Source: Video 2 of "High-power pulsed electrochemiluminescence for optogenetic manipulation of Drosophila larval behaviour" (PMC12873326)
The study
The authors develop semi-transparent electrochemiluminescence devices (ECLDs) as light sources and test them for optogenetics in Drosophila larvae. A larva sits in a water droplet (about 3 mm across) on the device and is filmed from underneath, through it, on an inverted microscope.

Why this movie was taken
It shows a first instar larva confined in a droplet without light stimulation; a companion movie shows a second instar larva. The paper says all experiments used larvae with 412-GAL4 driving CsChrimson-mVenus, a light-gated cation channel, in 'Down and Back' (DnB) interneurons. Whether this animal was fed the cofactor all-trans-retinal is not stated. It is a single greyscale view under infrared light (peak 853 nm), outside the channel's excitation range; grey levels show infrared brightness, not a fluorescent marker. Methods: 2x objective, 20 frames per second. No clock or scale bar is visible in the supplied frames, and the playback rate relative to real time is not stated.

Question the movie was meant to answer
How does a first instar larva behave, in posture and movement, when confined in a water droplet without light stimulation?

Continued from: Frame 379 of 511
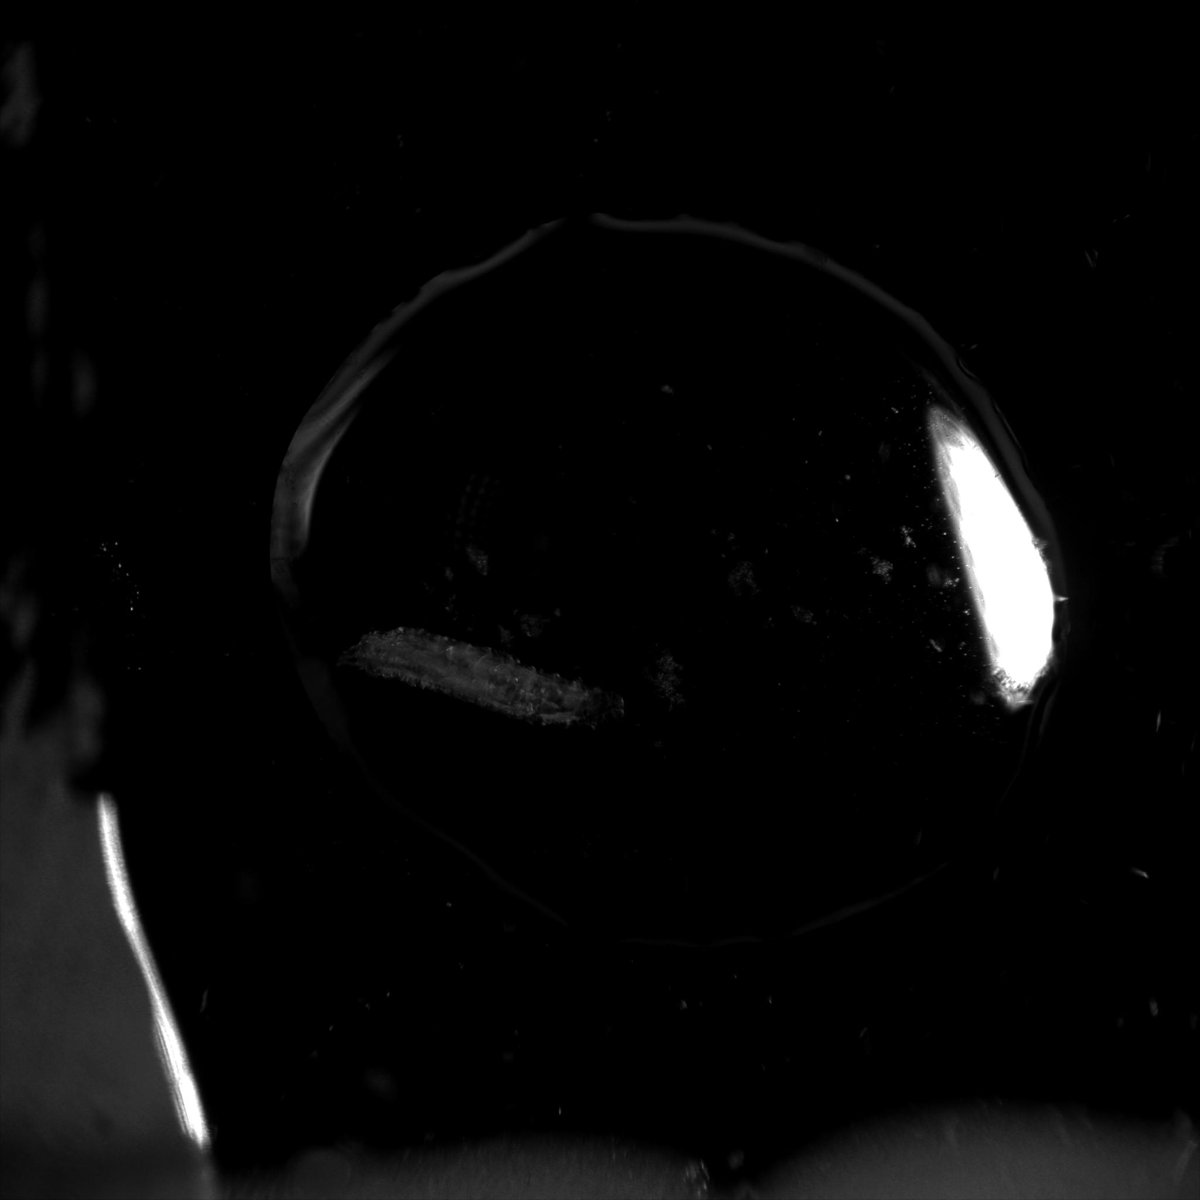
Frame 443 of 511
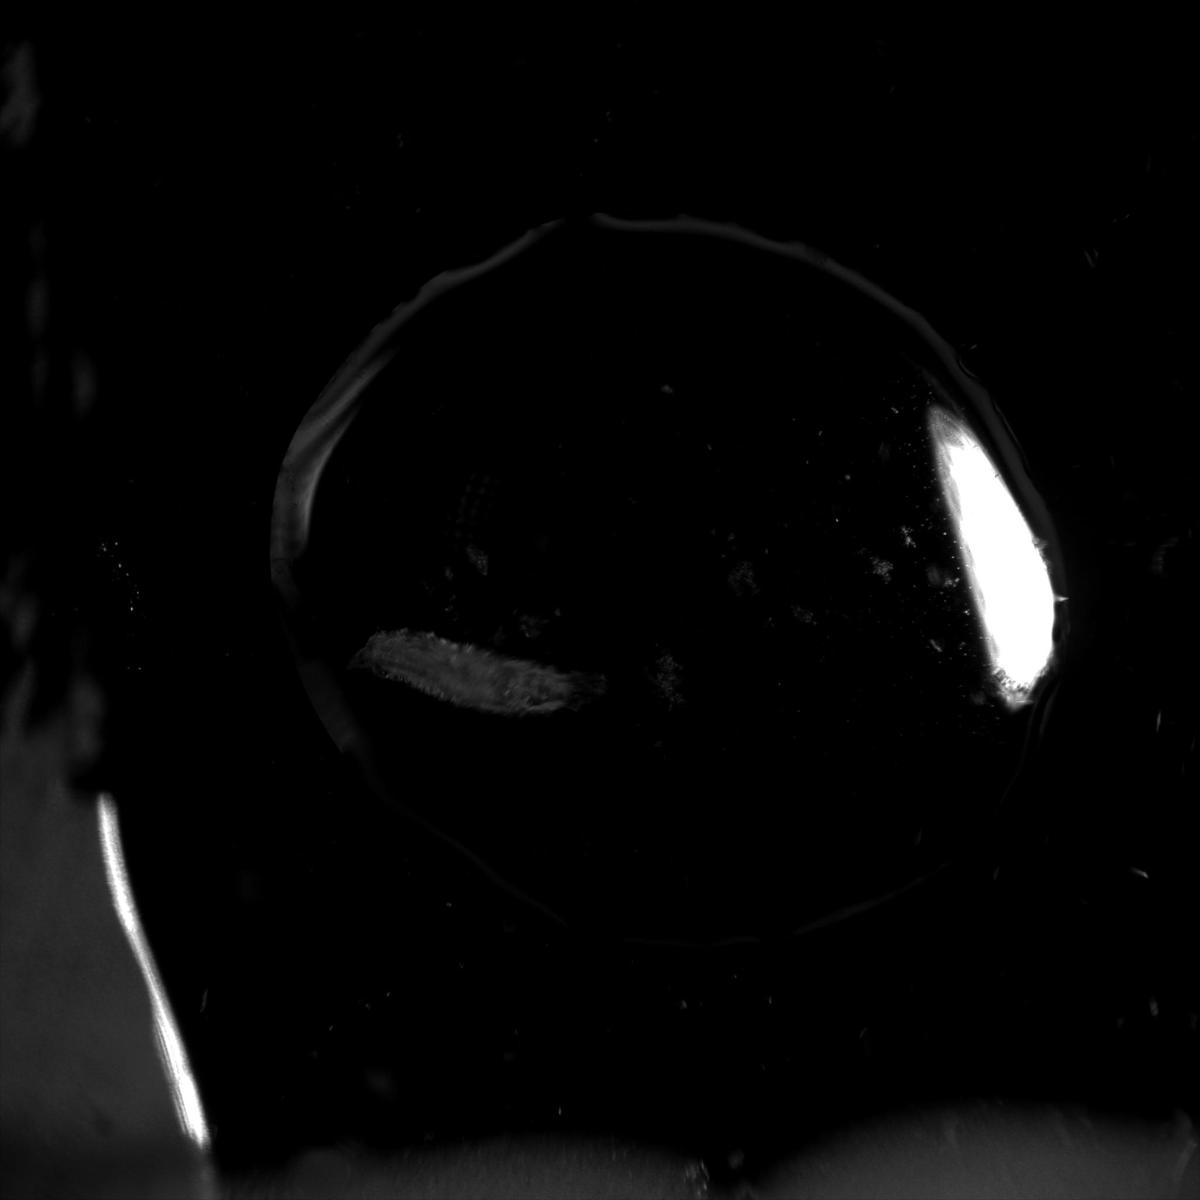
The larva runs two retract-and-bend strokes separated by a pause, so its search still comes in bouts. In the first, it shortens by roughly a sixth end to end as its trunk angles rimward and its narrow tip hooks toward the droplet's interior. The hook then disappears and the head reaches out again. For about the middle third of the interval the larva holds a shallow curve, head pointing slightly rimward, with only small probing. It then reverses the bend: the front swings about 10 degrees inward and the body shortens by roughly a tenth, with streaks along the trunk suggesting it is still moving. The two retractions peak about 57 frames apart.

Longitudinal muscles probably contract on both flanks in each retraction, now harder on the interior-facing one. This again pairs shortening with bend reversal, supporting a repeated motor sequence, though touch could trigger a stroke.

In the first stroke the front draws back before the rear slides inward by about 5% of body length, and the front re-extends last, as in most earlier strokes. In the second, the rear slips inward slightly before the front retracts, so the order is not fixed. Neither leaves clear net travel. Neither bend approaches the earlier C, and no roll is visible.

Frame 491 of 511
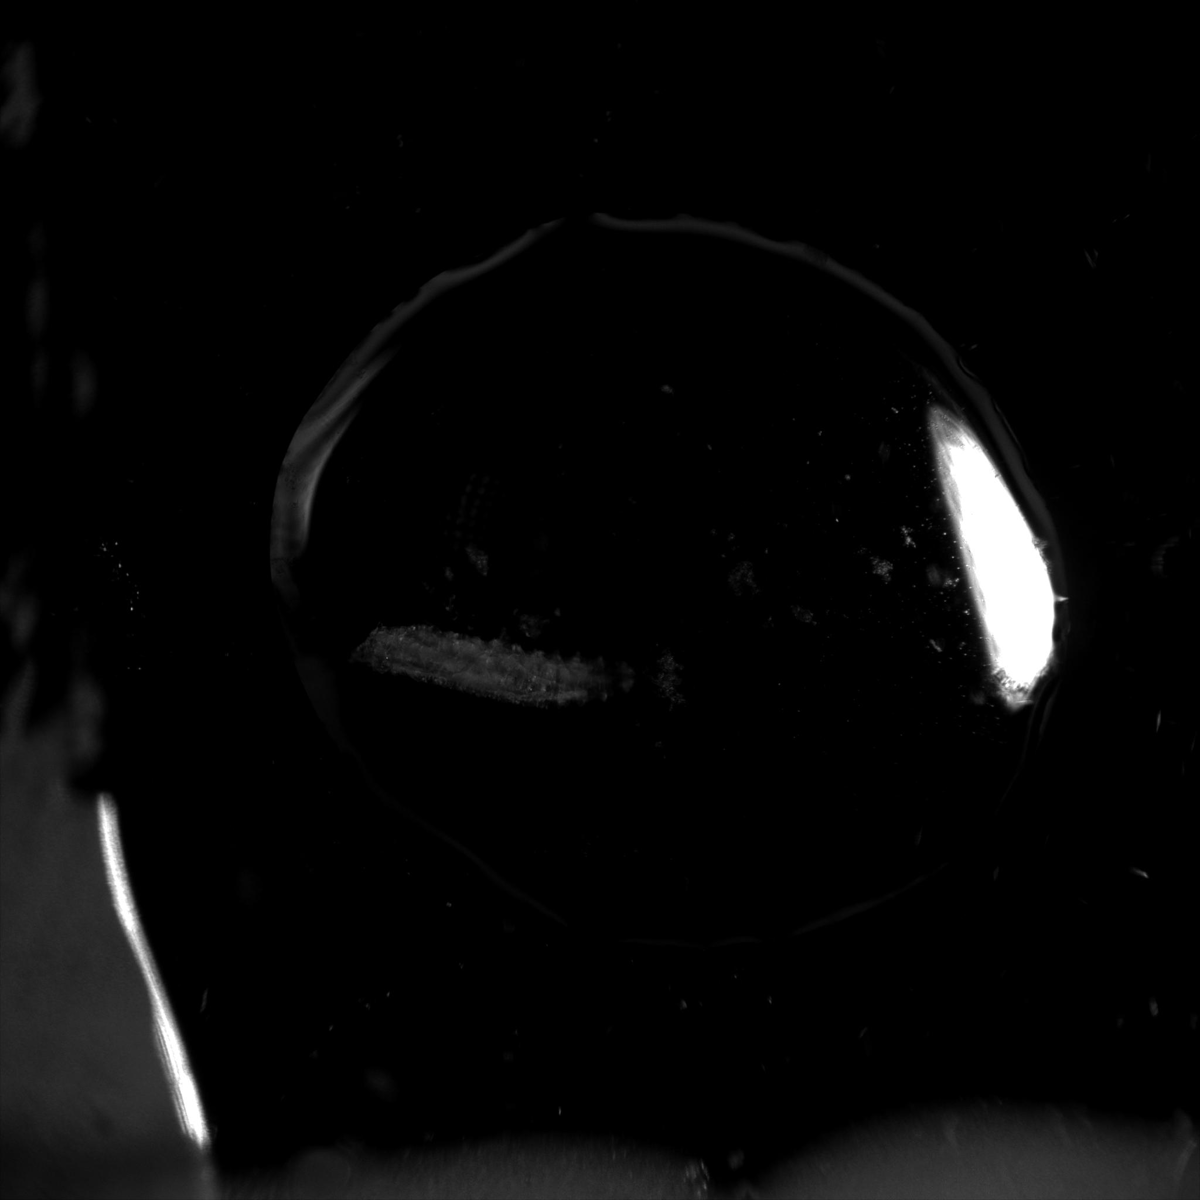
The larva completes the stroke it had begun, then makes another bend and reach, ending about a tenth longer end to end but pointing almost the same way. In the first eight frames or so, its front swings toward the nearby rim and the body shortens by a few percent. It re-extends slightly, then the front third hooks toward the droplet's interior while the trunk still angles rimward. Over roughly the last half of the interval, the hook opens gradually as the trunk swings into line behind the head and a slender front tip pushes out.

Longitudinal muscles on the rim-facing flank probably contract first, then those on the interior-facing flank at the front. As they relax, haemolymph pressure likely re-extends the head, though elastic cuticle could help straighten the trunk.

The rear stays almost fixed, so the larva gains reach rather than ground. That again supports alternating head casts around an anchored tail over crawling, although a stroke that fails to grip could look similar. No C-bend or roll is visible.

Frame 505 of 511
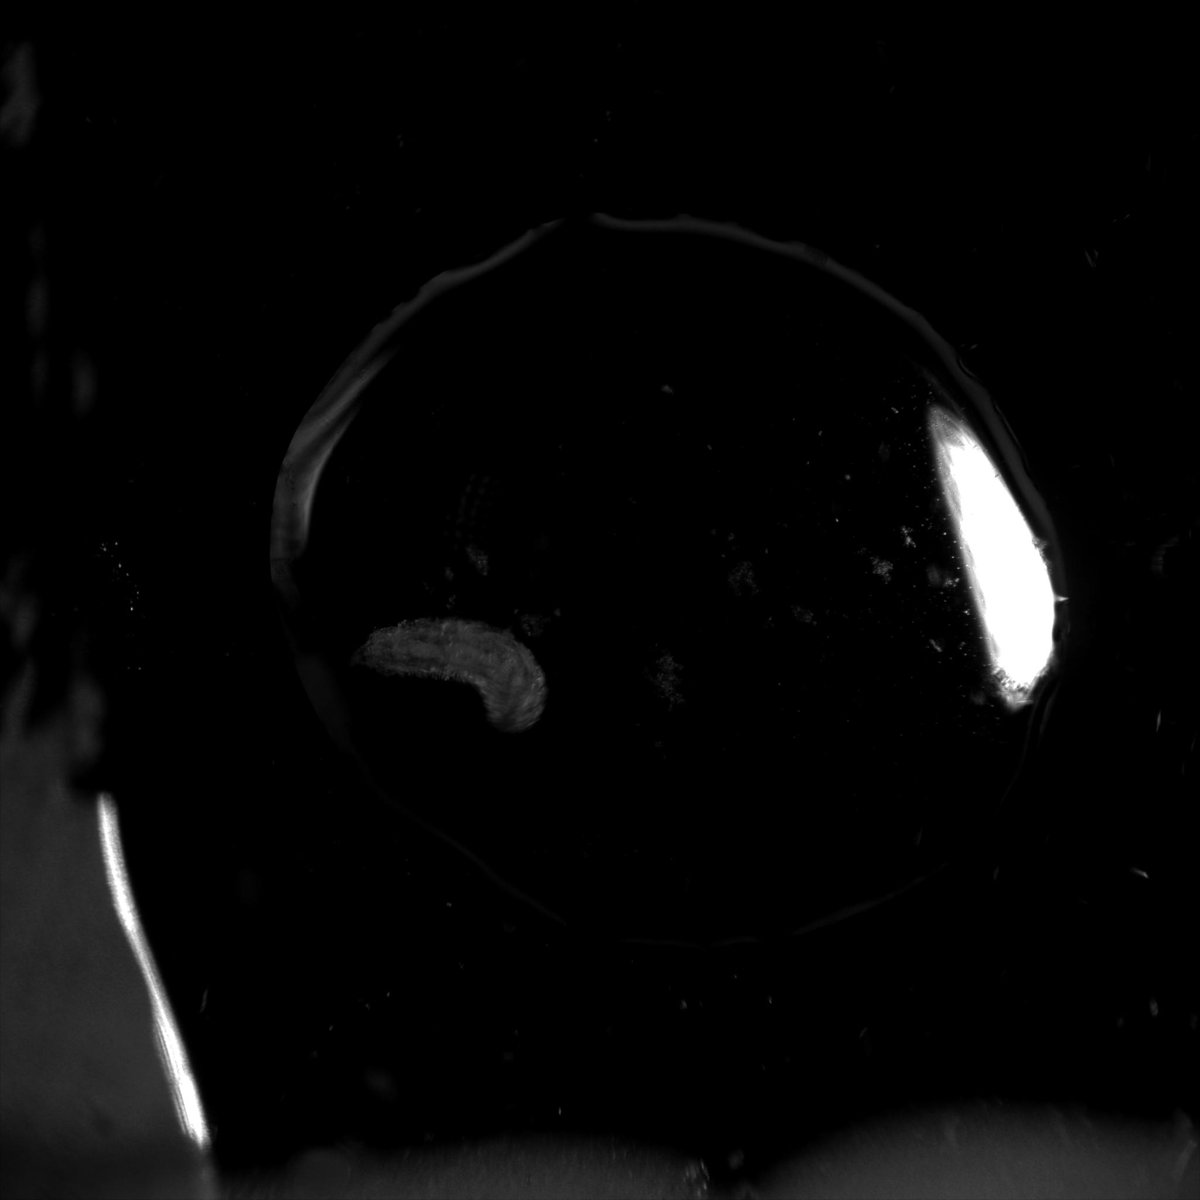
The larva ends its reach with a fast retraction that turns into a deep J-shaped fold, much like its earlier one. It first holds the extended posture briefly. The slender head then pulls in and the front swings toward the nearby rim, reversing the preceding hook. Bending becomes fastest over the last five frames or so, until the front lies nearly at right angles to the rear; streaking there suggests it is still moving.

The body shortens by nearly a quarter along its curve, so longitudinal muscles probably contract on both flanks, then harder on the rim-facing one. The rear stays fixed while the middle bows slightly the other way.

Retraction again accompanies bend reversal, further supporting a repeated motor sequence. The head had stopped close to a debris clump, so touch could have triggered withdrawal, but the clump did not move and a gap remained visible. This second right-angle fold without light stimulation shows that deep bends recur at baseline. No roll or crawling step is visible.

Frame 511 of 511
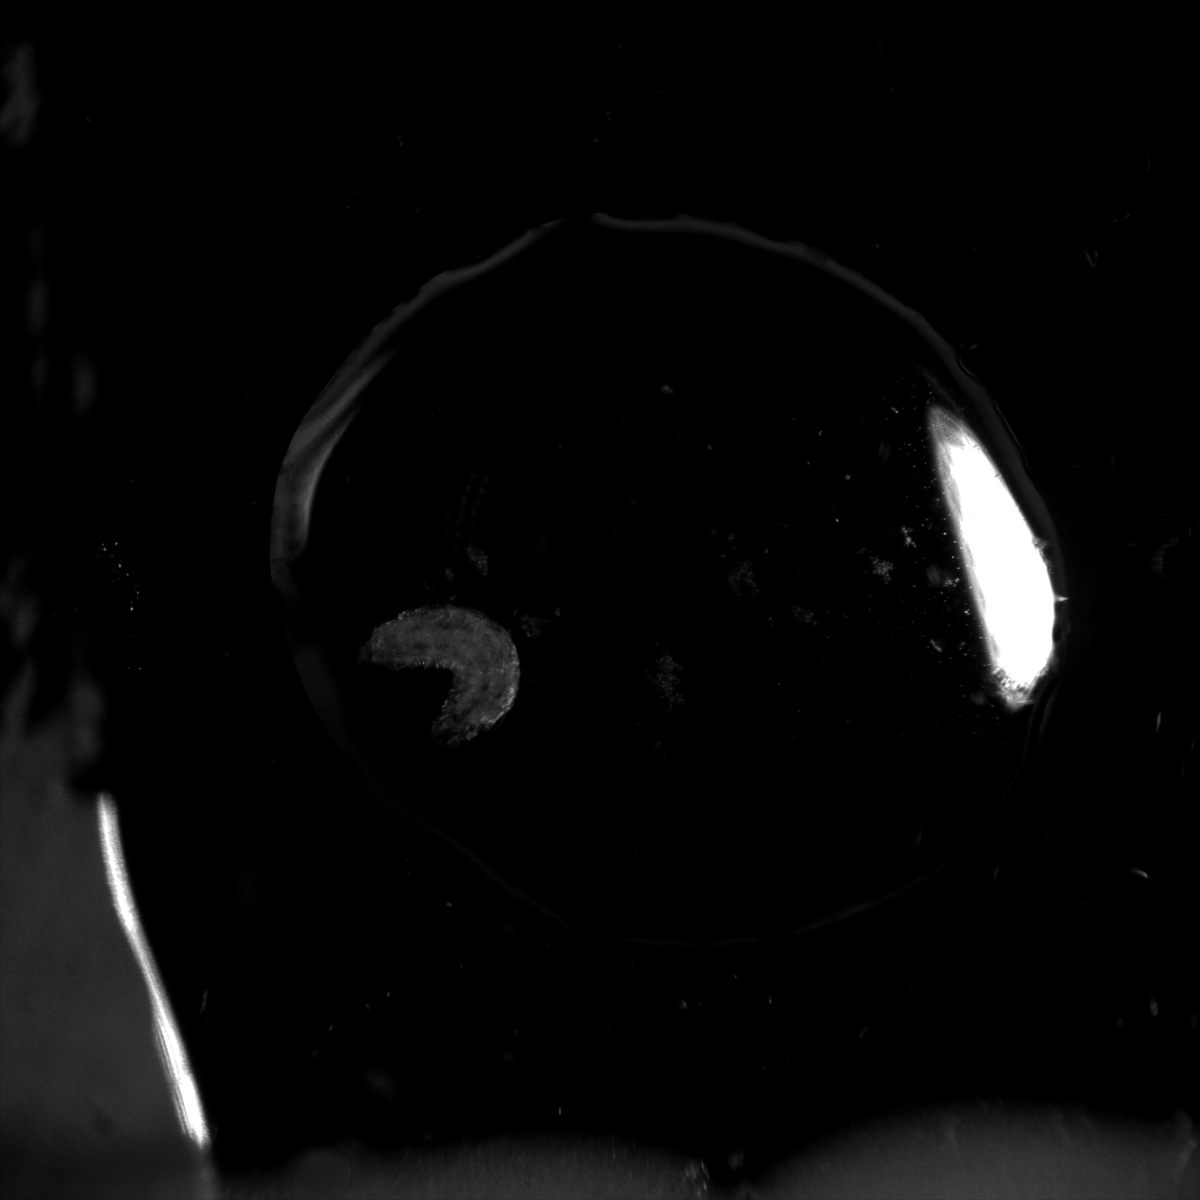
The larva turns the J into a second whole-body C, repeating the sequence seen before its first C. The bend spreads rearward through the middle segments while the head tip, narrow again, pushes out and curls back toward the tail. The ends come about a third closer with little change in length along the curve, so retraction has given way to bending. The ends are still closing at a steady pace when the movie stops, so the C may not have reached its deepest point.

Rim-facing longitudinal muscles probably contract across more segments, while front segments relax and haemolymph pressure re-extends the head. The serrated inner edge again fits crumpled cuticle. The rear shifts inward only slightly and the trunk bows outward around it.

The recurrence favours a self-generated pattern over a chance response to touch, though two examples cannot settle that. Across the movie, this larva repeats a retract-and-extend stroke roughly every 40 to 60 frames, with pauses, head casts and occasional C-bends around a rear that shifts in and out but stays near the rim, with little travel and no visible roll. A C-bend under stimulation would therefore need comparison with this baseline in rate, timing and duration.

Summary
The larva is a pressurised, segmented tube. Its longitudinal muscles probably shorten and bend it by contracting on both flanks or unevenly, while haemolymph pressure and elastic cuticle re-extend it. Throughout, its presumed head end sweeps about a rear that stays near the droplet rim, shifting in and out by up to about 8% of body length.

Its main activity is a repeated stroke. The body shortens by about a seventh, usually with a reversal of bend, then re-extends more slowly. Shortening is fastest near frames 41, 89, 149, 229, 258, 295, 338, 384, 441 and 498, so most strokes come 40 to 60 frames apart. In most, the front retracts first, the rear then slides inward and the front extends last. The stroke at 149 deepens into a J (155) and a whole-body C (163). The larva holds the C to about 175 and opens it from 187, with a brief re-bend near 230, until it is almost straight by 257. Smaller strokes turn it back toward the droplet's interior (289–379). Pauses and casts follow, then a second J (505) and C (511). At 20 frames per second, the movie would span about 25 s and strokes would be 2 to 3 s apart, but the playback rate is unstated.

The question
Without light stimulation, this confined larva stays awake and alternates pauses with head casts, retractions and occasional deep bends, while travelling little. Its posture ranges from nearly straight (frames 1, 257) through a J (155, 505) to a whole-body C (163–175, 511). The rear-then-head advance around 344–355 looks like a crawling step but is the second half of the repeated stroke, and its gain is small and mostly lost by 379. I saw no roll: lengthwise markings keep nearly the same place across the body's width, though a slight twist is possible.

The movie answers the question clearly for this animal and period, but only partly for first instar larvae generally: it shows one larva, and the second C is cut off. The companion second instar also makes deep C-bends without stimulation. The movie cannot show what causes the bends or whether DnB neurons are active, and 412-GAL4 also labels some other brain and nerve-cord neurons [PMC5869015]. C-bends under stimulation therefore need comparison with this baseline.

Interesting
1. The stroke recurs fairly regularly and is mostly front-led, whereas newly hatched larvae on agarose crawl almost only forward, by tail-to-head waves lasting about 1.4 s [PMC3616270]. In the isolated nervous system, asymmetric activity accompanies backward waves more often than forward ones [PMC4637366], so this could be a backward-like wave with a turn, in a body that cannot grip. Confidence: high for the repetition, low for the wave type. Test: image muscle calcium segment by segment in droplets and on agarose.

2. Both Cs follow a J that spreads rearward as the head tip narrows and pushes out (155–163, 505–511). This could be a stereotyped sequence growing out of an ordinary stroke. Confidence: moderate for the pattern, low for its cause. Test: track midlines in many larvae, and silence DnB neurons to ask whether they contribute.

3. The rear stays at the rim: retraction pushes it outward into a point (339), and the nearby water edge brightens in several strokes, then dims as it withdraws. Spiracles at the surface, simple adhesion or mere contact could explain this. Confidence: high for the pivot, low for the mechanism. Test: image from the side, and compare droplets with fully submerged larvae or altered surface tension.

4. Both Cs curl toward the same flank, from similar orientations. This could reflect a turning bias or the nearby rim. Confidence: low, with two events. Test: score bend side in many larvae, centred or beside rims on either side.

